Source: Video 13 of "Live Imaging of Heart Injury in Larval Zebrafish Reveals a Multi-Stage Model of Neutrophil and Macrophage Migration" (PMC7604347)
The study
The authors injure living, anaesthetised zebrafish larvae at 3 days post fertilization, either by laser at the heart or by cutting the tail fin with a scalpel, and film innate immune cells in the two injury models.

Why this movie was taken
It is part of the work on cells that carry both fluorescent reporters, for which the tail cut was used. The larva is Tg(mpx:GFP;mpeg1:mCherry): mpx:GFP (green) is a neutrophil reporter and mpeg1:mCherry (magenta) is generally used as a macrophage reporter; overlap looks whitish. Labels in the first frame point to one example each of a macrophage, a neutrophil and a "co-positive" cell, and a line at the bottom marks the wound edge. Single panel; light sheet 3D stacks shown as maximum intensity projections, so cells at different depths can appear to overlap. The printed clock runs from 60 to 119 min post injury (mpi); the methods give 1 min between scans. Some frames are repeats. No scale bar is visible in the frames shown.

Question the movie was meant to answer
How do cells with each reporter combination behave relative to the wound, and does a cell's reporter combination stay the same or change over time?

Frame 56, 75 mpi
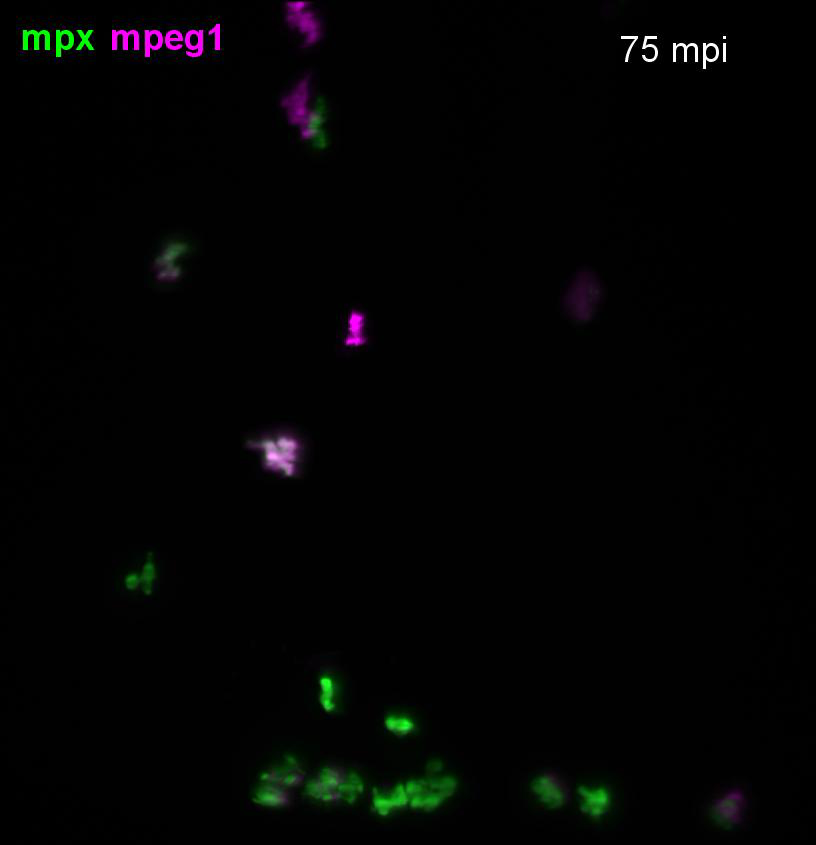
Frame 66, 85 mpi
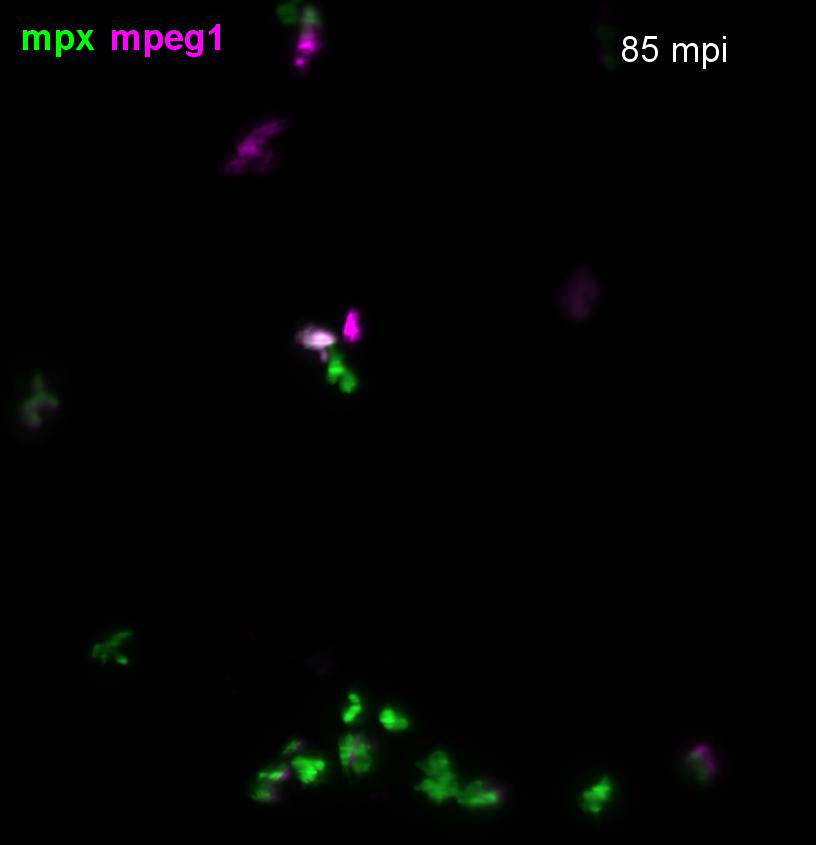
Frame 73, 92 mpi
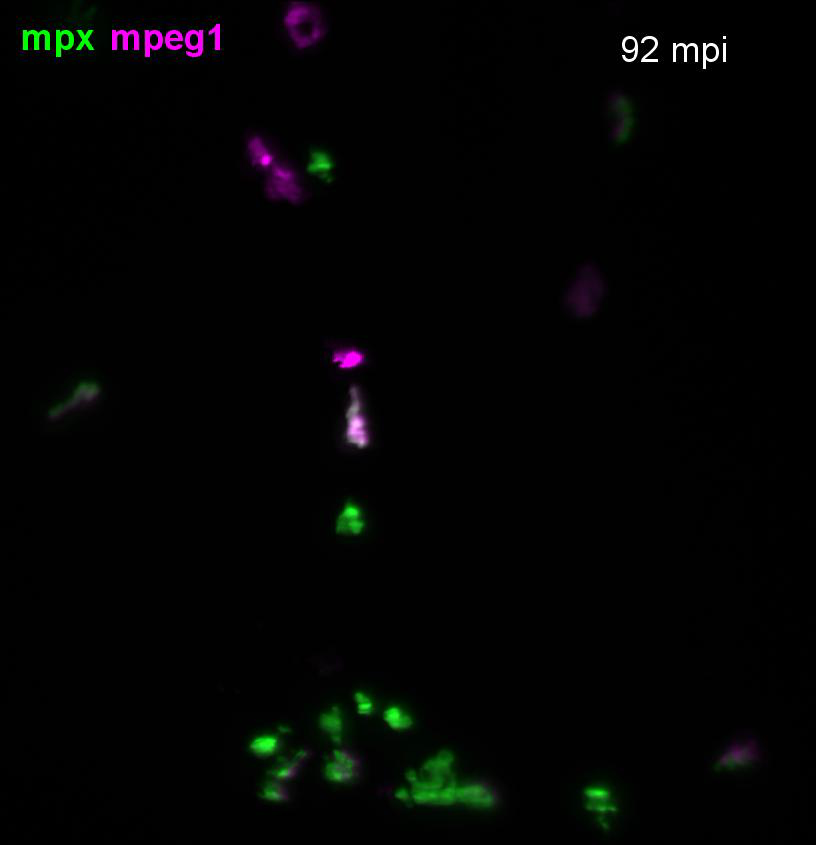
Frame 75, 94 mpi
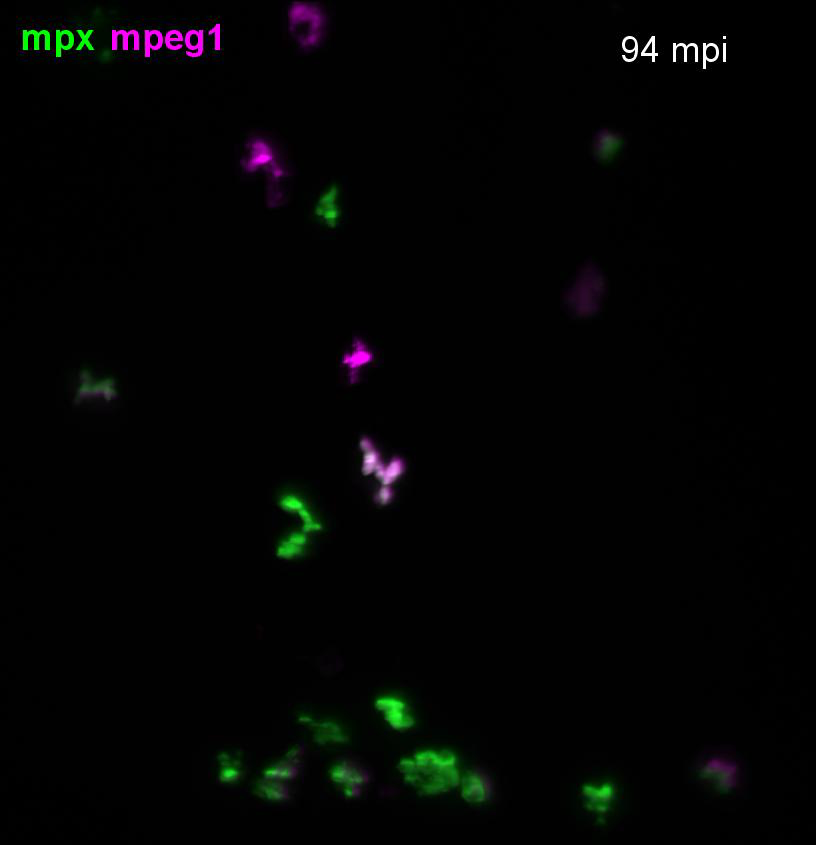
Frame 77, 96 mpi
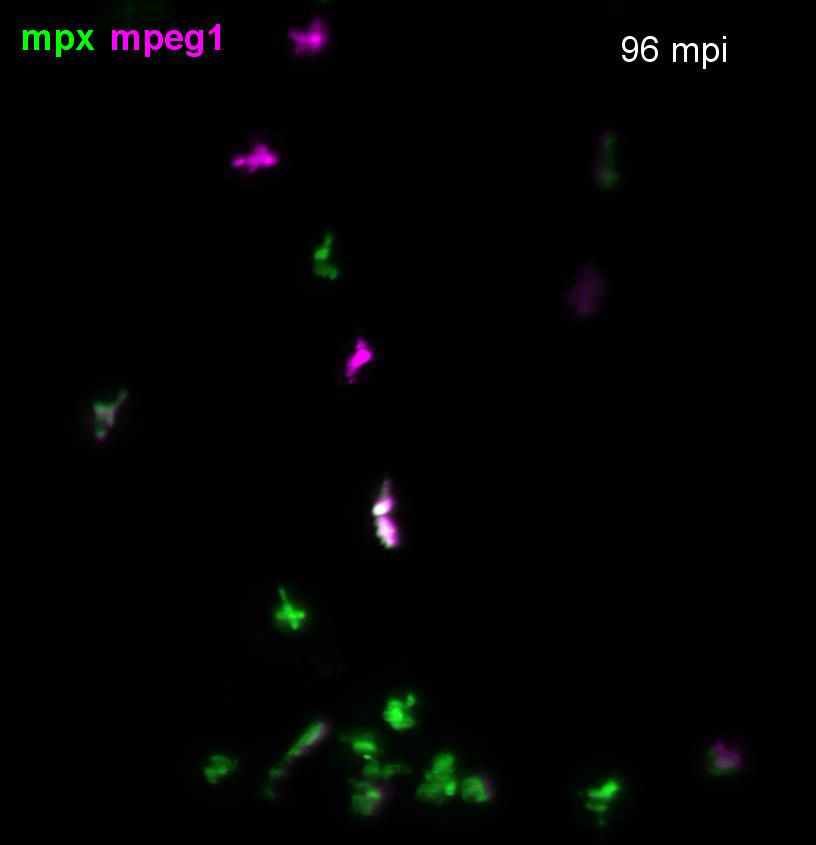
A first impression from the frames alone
A neutrophil arrests short of the wound and holds one spot for about 45 minutes while a second cell hovers beside it. Seen: after running woundward, one bright, rounded mpx:GFP cell stops by about 73 mpi and stays at essentially the same place to 119 mpi, changing only its outline. A second bright GFP cell jitters within about a cell length of it for most of that time, although its identity is uncertain when other cells pass (around 94-99 mpi). Other neutrophils and the bright co-positive cell pass close by. The notes do not follow this arrest. Established: neutrophils can stop on strong local cues, adhere, phagocytose, or die, and arrested or dying cells can seed swarms elsewhere. Here no large swarm builds on the cell and its GFP does not visibly fade, so early lysis is unlikely. Inference: a local stop signal, a physical trap, or a long phagocytic or adhesive contact with something unlabelled.

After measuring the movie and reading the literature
A neutrophil rounds up and freezes near wound
One neutrophil running towards a cut tail fin in one zebrafish larva stops short of the edge, becomes compact and keeps its place and almost its shape for 46 minutes while another neutrophil roams nearby and touches it briefly; a rounded, non-moving state like this is already described for zebrafish wound neutrophils.

What stopped this cell, and whether it is alive, cannot be tested here: the movie has no death, calcium or tissue label. What can be tested is the behaviour, and it is real, in one cell of one larva.

Neutrophils reaching a cut fin usually keep crawling and changing shape. At about 70-73 min after injury two or three GFP-only neutrophils tangle just above the edge cluster. When they part, one remains as a compact two-lobed body and stays to the end at 119 min. It never lies more than 7.4 px from its mean position, with a cell length of about 25 px. Of 12 longer GFP tracks it alone keeps its outline from frame to frame (overlap 0.93; the others 0.35-0.79). Images 10 min apart correlate at 0.976, against 0.82 for its neighbour. The first reader thus undersold the freeze. Frames are not repeated, the spot was dark shortly before, and the body stays recognisable through contacts, which argues against debris or a relay of cells. GFP does not fade, though some pixels are near saturation.

The second cell is also real: it comes within 22-56 px, merges with the first at 94-99 min, touches again near 111 min and leaves. But nothing shows that it is drawn to it. Late in the film only 5 of 16 of its steps lead towards the arrested cell, and other GFP is at least as common around a point 60 px to the left.

The closest precedent is Isles and colleagues: at larval tail-fin wounds a pioneer neutrophil stops, rounds and stays intact, and is joined after about 36 min. A pioneer-like arrest is my first choice at about 45%. Early death with GFP retained is almost as likely, about 38%, because the shape is so static and no swarm forms. The source paper's Video 4 holds one loosely similar cell, rounded and stationary though less frozen, that the authors say is about to die. A trap or long phagocytic contact is possible.

The paper uses this movie only to show that GFP-only cells do not become co-positive. Figure 7H averages per larva, Figures 2 and 5 give counts, routes and speeds, and the supplement legends do not mention the arrest. Two other still GFP objects sit in the edge cluster, so stillness alone is not unique. What remains is one well-measured case of a known behaviour; the missing swarm is its only loose end, and the film may be too short.

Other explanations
1. Dying or dead neutrophil keeping its GFP (about 38%, hardly separable from the favourite). For: compaction, near-frozen shape, no swarm (apoptotic neutrophils did not start swarms in PMC8298094, n = 2); Video 4's cell is said by the authors to be about to die. Against: no fragmentation, dimming or uptake in 46 min; apoptosis this early was infrequent in PMC8298094. Early lysis is unlikely since GFP should leak.
2. Physical trap, tight adhesion, or long phagocytic contact with something unlabelled (about 14%). For: fixed place. Against: a held live cell should still ruffle; nothing resolvable inside it.
3. Immobile debris or autofluorescence (about 2%): the spot is dark at frames 47-48.
4. Different cells in succession (about 1%): continuous template match.
5. Repeated or frozen frames: excluded, frames 41-100 all differ.
Does the arrested cell attract its neighbour? Not supported. The neighbour steps towards it in 13 of 20 steps at frames 54-73, when it is also running woundward, but in only 5 of 16 steps at frames 81-100 (mean -0.27 px/min). Other GFP is present around the arrested cell in 83% of frames, against 100% around a control point 60 px to the left and 62% at 100 px left, and 0-2% to the right. The spot lies in a generally busy region, so 'hovers beside it' is seen but needs no bond between the cells.

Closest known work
Nearest: PMC8298094 (opened). mpx:GFP pioneer neutrophils at larval tail-fin wounds stop, round up and stay non-motile before becoming swarm centres. Same: tissue, reporter, timing, rounding, arrest. Left as new: only that this one cell had no swarm within 46 min; the film may simply end too early.
PMC7372224 (opened, passages): abrupt deceleration with calcium flux on contact with necrotic tissue or clustering neutrophils; dying neutrophils lose reporter then take up PI. Same: sudden arrest at wounds. Differs: no calcium or PI here.
PMC7604347 (source, opened): Video 4, rounded stationary neutrophil before reported death. Differs: no breakdown seen here.
PMC6856356 (not opened, abstract only): Cxcr1/Cxcr2 trafficking in clustering and dispersal; topic only.

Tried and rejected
Attraction of the neighbour: tested by step direction and by local GFP occupancy against control points; not supported. Fixed-box intensity was contaminated by passing cells. A first moving-cell comparison was contaminated by static text and replaced by tracks. The magenta drift reference is usable only to about frame 85. Shrinkage as proof of death rejected: the candidate incoming cell is 458-606 px against 341-411 px after arrest, but the moving neighbour is just as small at about 200-340 px. Debris, cell turnover and repeated frames rejected. No scale bar, so distances stay in pixels. Two searches gave nothing closer in titles and abstracts.

